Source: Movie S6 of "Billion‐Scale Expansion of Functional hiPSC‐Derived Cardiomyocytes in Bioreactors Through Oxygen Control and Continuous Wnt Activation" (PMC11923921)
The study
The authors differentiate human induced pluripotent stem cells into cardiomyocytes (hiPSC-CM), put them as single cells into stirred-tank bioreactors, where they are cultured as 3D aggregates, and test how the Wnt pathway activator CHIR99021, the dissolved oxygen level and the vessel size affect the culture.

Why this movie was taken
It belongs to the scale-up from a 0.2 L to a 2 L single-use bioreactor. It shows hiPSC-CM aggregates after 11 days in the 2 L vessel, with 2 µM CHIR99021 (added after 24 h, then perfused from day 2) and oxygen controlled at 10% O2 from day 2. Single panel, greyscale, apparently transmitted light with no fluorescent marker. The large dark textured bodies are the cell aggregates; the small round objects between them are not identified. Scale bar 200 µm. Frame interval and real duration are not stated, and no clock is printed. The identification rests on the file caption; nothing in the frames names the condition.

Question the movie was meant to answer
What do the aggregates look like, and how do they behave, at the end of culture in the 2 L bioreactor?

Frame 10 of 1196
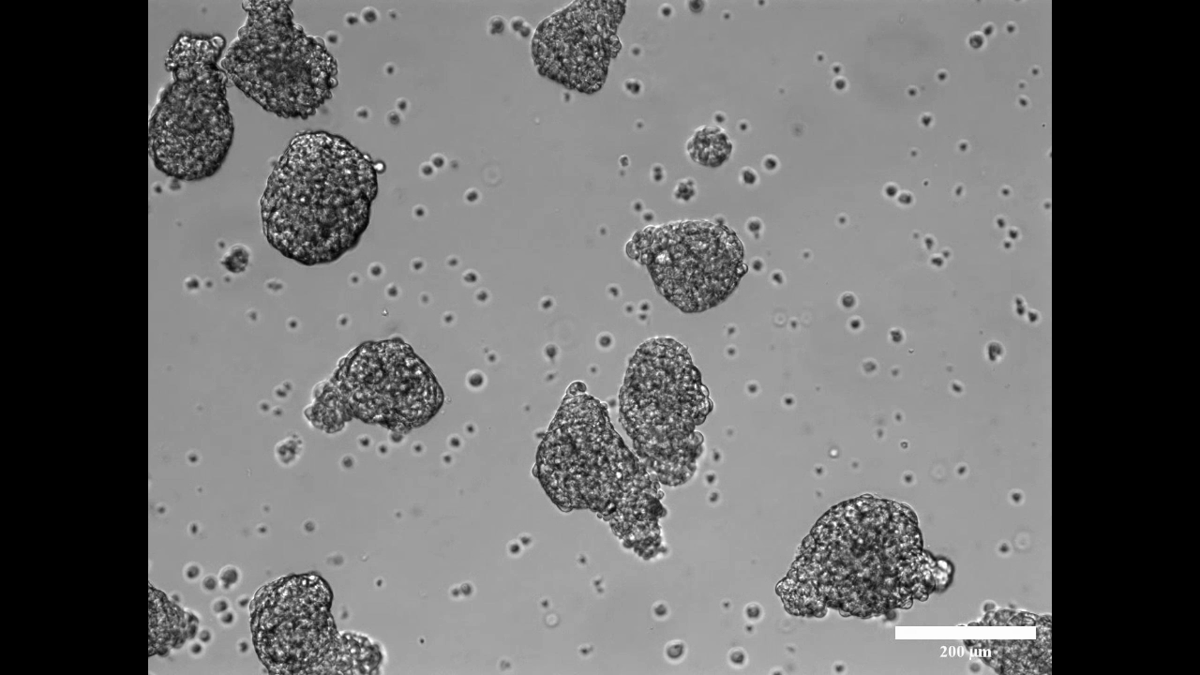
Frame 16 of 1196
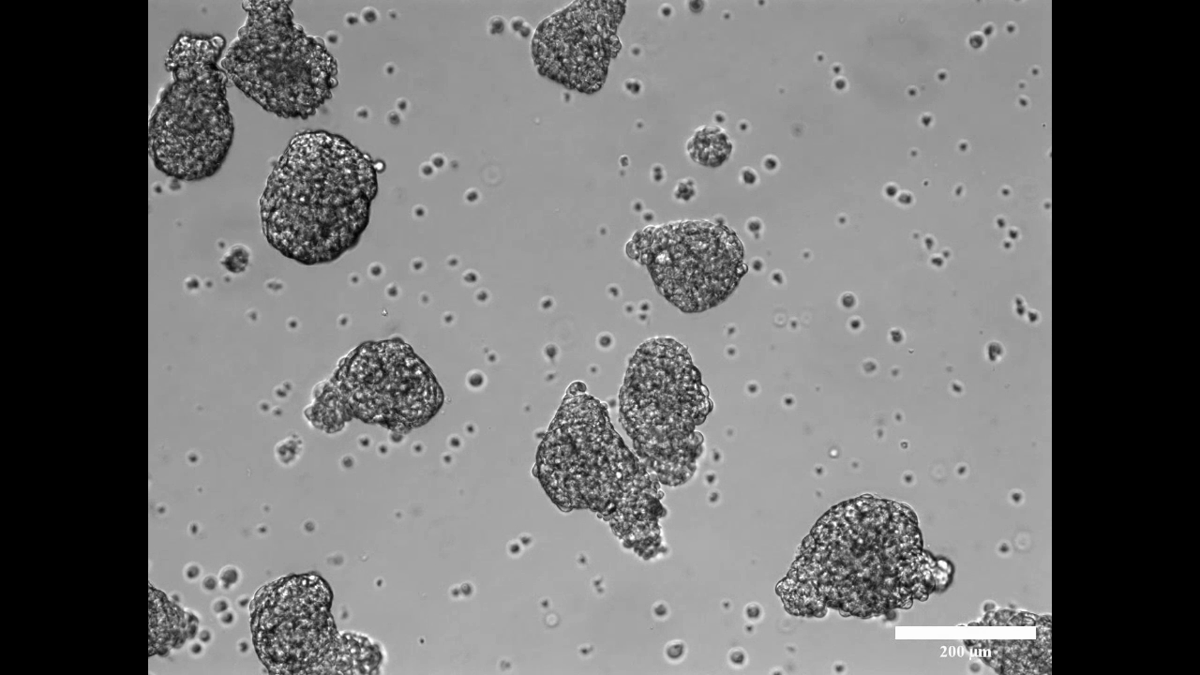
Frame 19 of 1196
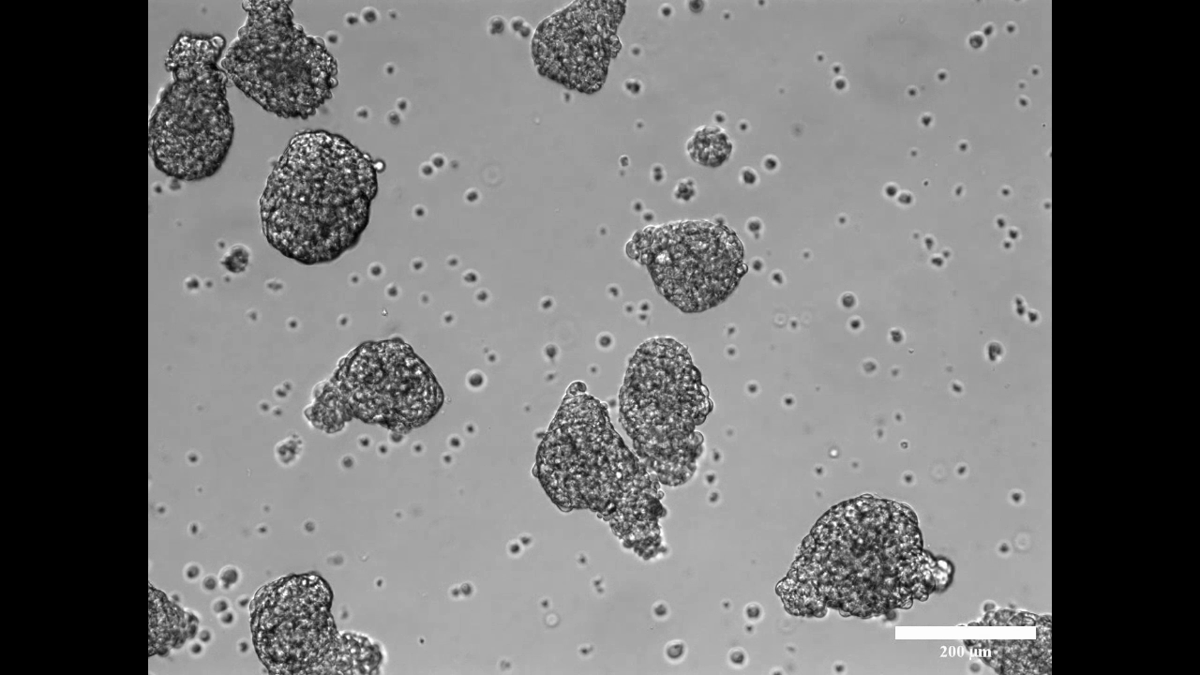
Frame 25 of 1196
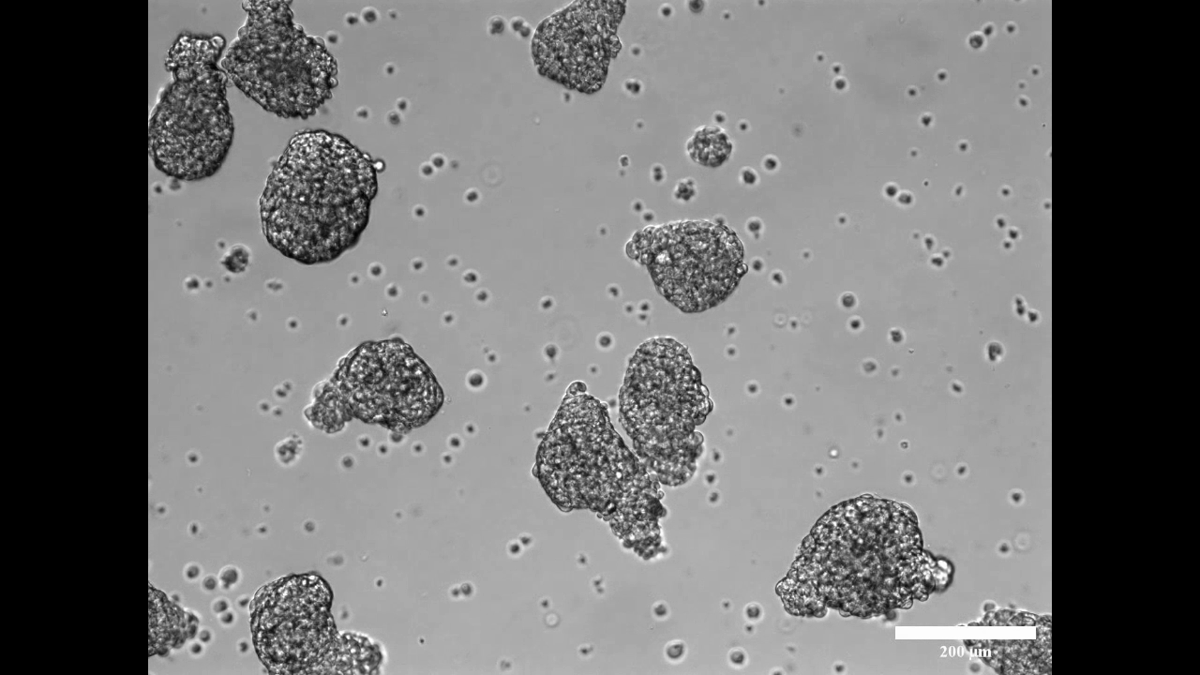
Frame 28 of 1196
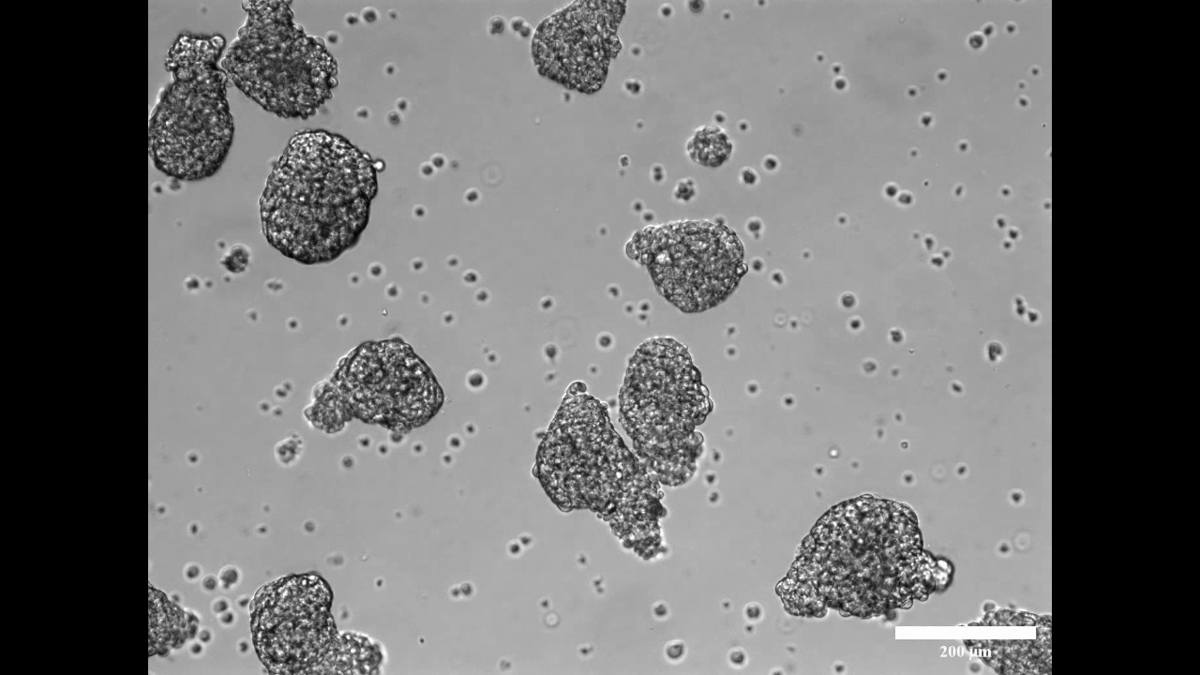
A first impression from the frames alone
Aggregates that beat less often also twitch for longer. Using the onsets and end times in the notes, twitch length rises with beat interval. The small cluster twitches for about 22-28 frames at intervals of about 170-240. The oval partner takes about 46-50 frames at about 230, and the bright-patch aggregate about 60 at 380-400. The knobbly-lobed aggregate takes about 75 at 450-480, the domed one with a side bulge about 80 at 434, and the rounded one over 100 at about 590. Contraction therefore fills roughly 12-20% of each cycle. Known restitution (longer cycles give longer action potentials) could contribute. However, the pear-shaped aggregate took about as long or longer to relax after its short pause (peak 1063 to about 1107) as after its long ones (849 to about 880). My inference is that a property of each tissue, such as calcium clearance, membrane currents, maturity or cell composition, sets both pacing and twitch length. Size may contribute, but the large oval partner is among the fastest.

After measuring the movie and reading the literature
Slower-beating heart cell clumps also twitch longer
In one film, nine heart-cell clumps that beat less often tended to take longer over each twitch, but five clumps in a sister film show no such link, and the general pattern is already known for stem-cell heart cells.

The tests that would identify a cause (pacing several aggregates at one rate, voltage or calcium imaging, staining) cannot be run on this movie, and the best available repeat came out against the claim: in Movie 4, five aggregates with intervals of 193-572 frames show no relation (rho 0.10 and -0.10), although five is too few to exclude a moderate one.

What is seen: in Movie 6, nine of twelve measured regions could be used as independent beating aggregates. Their usual interval runs from about 220 to 595 frames and twitch duration from about 23 to 96. Rank correlation is 0.83-0.85, stays at 0.76-0.79 without the small cluster, and becomes marginal (p 0.05-0.09) without both extremes. No single aggregate creates it. It is loose: the top-edge aggregate twitches longer than two slower ones, and a tenth aggregate, which beat once after at least 990 quiet frames, has a narrower half-height width than aggregates at 434-464. Two of the nine have only one measured interval. The active fraction varies from 10 to 24%.

Other movies do not settle it. Movies 3 and 5 gave two usable aggregates each, in the same direction, out of 7 and 13 regions. Without their two short-twitch bodies the other movies show no significant trend.

Does a longer pause itself lengthen the next twitch? Only slightly, if at all. Pooled over 39 beats in three movies the slope was slightly negative, but 12 beats come from one body in Movie 5 and one overlaps a glitch. By hand from a check, Movie 6 alone gives about +0.14 without that beat, against 0.74-1.14 across aggregates. The pear-shaped aggregate kept its half-height width at 38 after intervals of 399, 373 and 214, while its full duration fell from 62 to 56. This leans towards stable differences between aggregates, as the first reader inferred, but slow adaptation to a sustained rate is untested. Calcium clearance, currents, maturity and composition are conjecture.

The source paper mentions only spontaneous beating for this movie, and Figure 5 plots no kinetics. Figure 7 and Table S3 already show longer calcium transients in slower groups, though the day-11 correlation with pacing is not significant.

The relation is established electrically: 96 hiPSC-CM samples (PMC5140066) and 780 recordings (PMC9800870). Fourteen hESC-CM clusters showed none and stayed different under equal pacing (PMC4700458). What remains new is a motion-based, unreplicated case in nine aggregates.

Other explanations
1) Rate-dependence (longer cycle, longer twitch), including slow adaptation to a sustained rate: ~0.3. For: FPD-ISI relation in 96 samples (PMC5140066); Table S3 of the source; pear-shaped durations 62/61/56. Against: within-aggregate slope near zero and far below the across-aggregate slope; but beat-to-beat variation cannot test slow adaptation. 2) Chance in nine aggregates: ~0.15. For: Movie 4 shows none; p 0.05-0.09 without both extremes. Against: jackknife 0.76-0.93. 3) Size of the smallest bodies: ~0.1. For: pooling 18 aggregates of four movies, rho falls from 0.65 to 0.49 (p 0.064, FWHM) when three short-twitch bodies are removed. Against: partial rho for area 0.09 in Movie 6 and the trend survives without the small cluster. 4) Imaging artefact (threshold, compression, projection): ~0.05. Widths are amplitude-normalised and the raw traces show it; focal depth can alter measured durations (PMC10643565) and was not controlled.

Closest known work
Nearest: PMC5140066 (opened passages): 96 hiPSC-CM sheet samples, longer interval goes with longer field potential, R2 0.386; same relation, but electrical and 2D. PMC9800870 (opened passages): 780 recordings, APD90 positively correlated with cycle length; isolated-cell voltage. PMC4700458 (opened passages): 14 hESC-CM clusters, APD80 not correlated with spontaneous rate, differences persist at 90 bpm; same unit, opposite result, like Movie 4. PMC3356329: FWHM and rate by AFM, no regression in passages read. PMC10643565: optical-flow cluster contraction; cooling slows rate and lengthens relaxation. PMC6403385: IBI and FPD scaling within aggregates. Left as new: only a motion-based version in nine free-floating bioreactor aggregates, unreplicated.

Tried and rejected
First flow script returned nothing, replaced. First drift correction failed, redone. Beat detection in Movie 3 failed before drift correction. Movie 5: 11 of 13 regions not measurable (weak, overlapping or coupled motion). Movie 4: one still cluster, one drifting aggregate and one sharing its neighbour's beats left out. Rejected: fixed duty fraction; size as sole cause within Movie 6. My earlier statement that twitches did not lengthen at all with the preceding pause was too strong: in Movie 6 alone the slope is slightly positive without the glitch beat. Literature searches found no twitch-duration against interval plot for free-floating hiPSC-CM aggregates, in an open subset only.

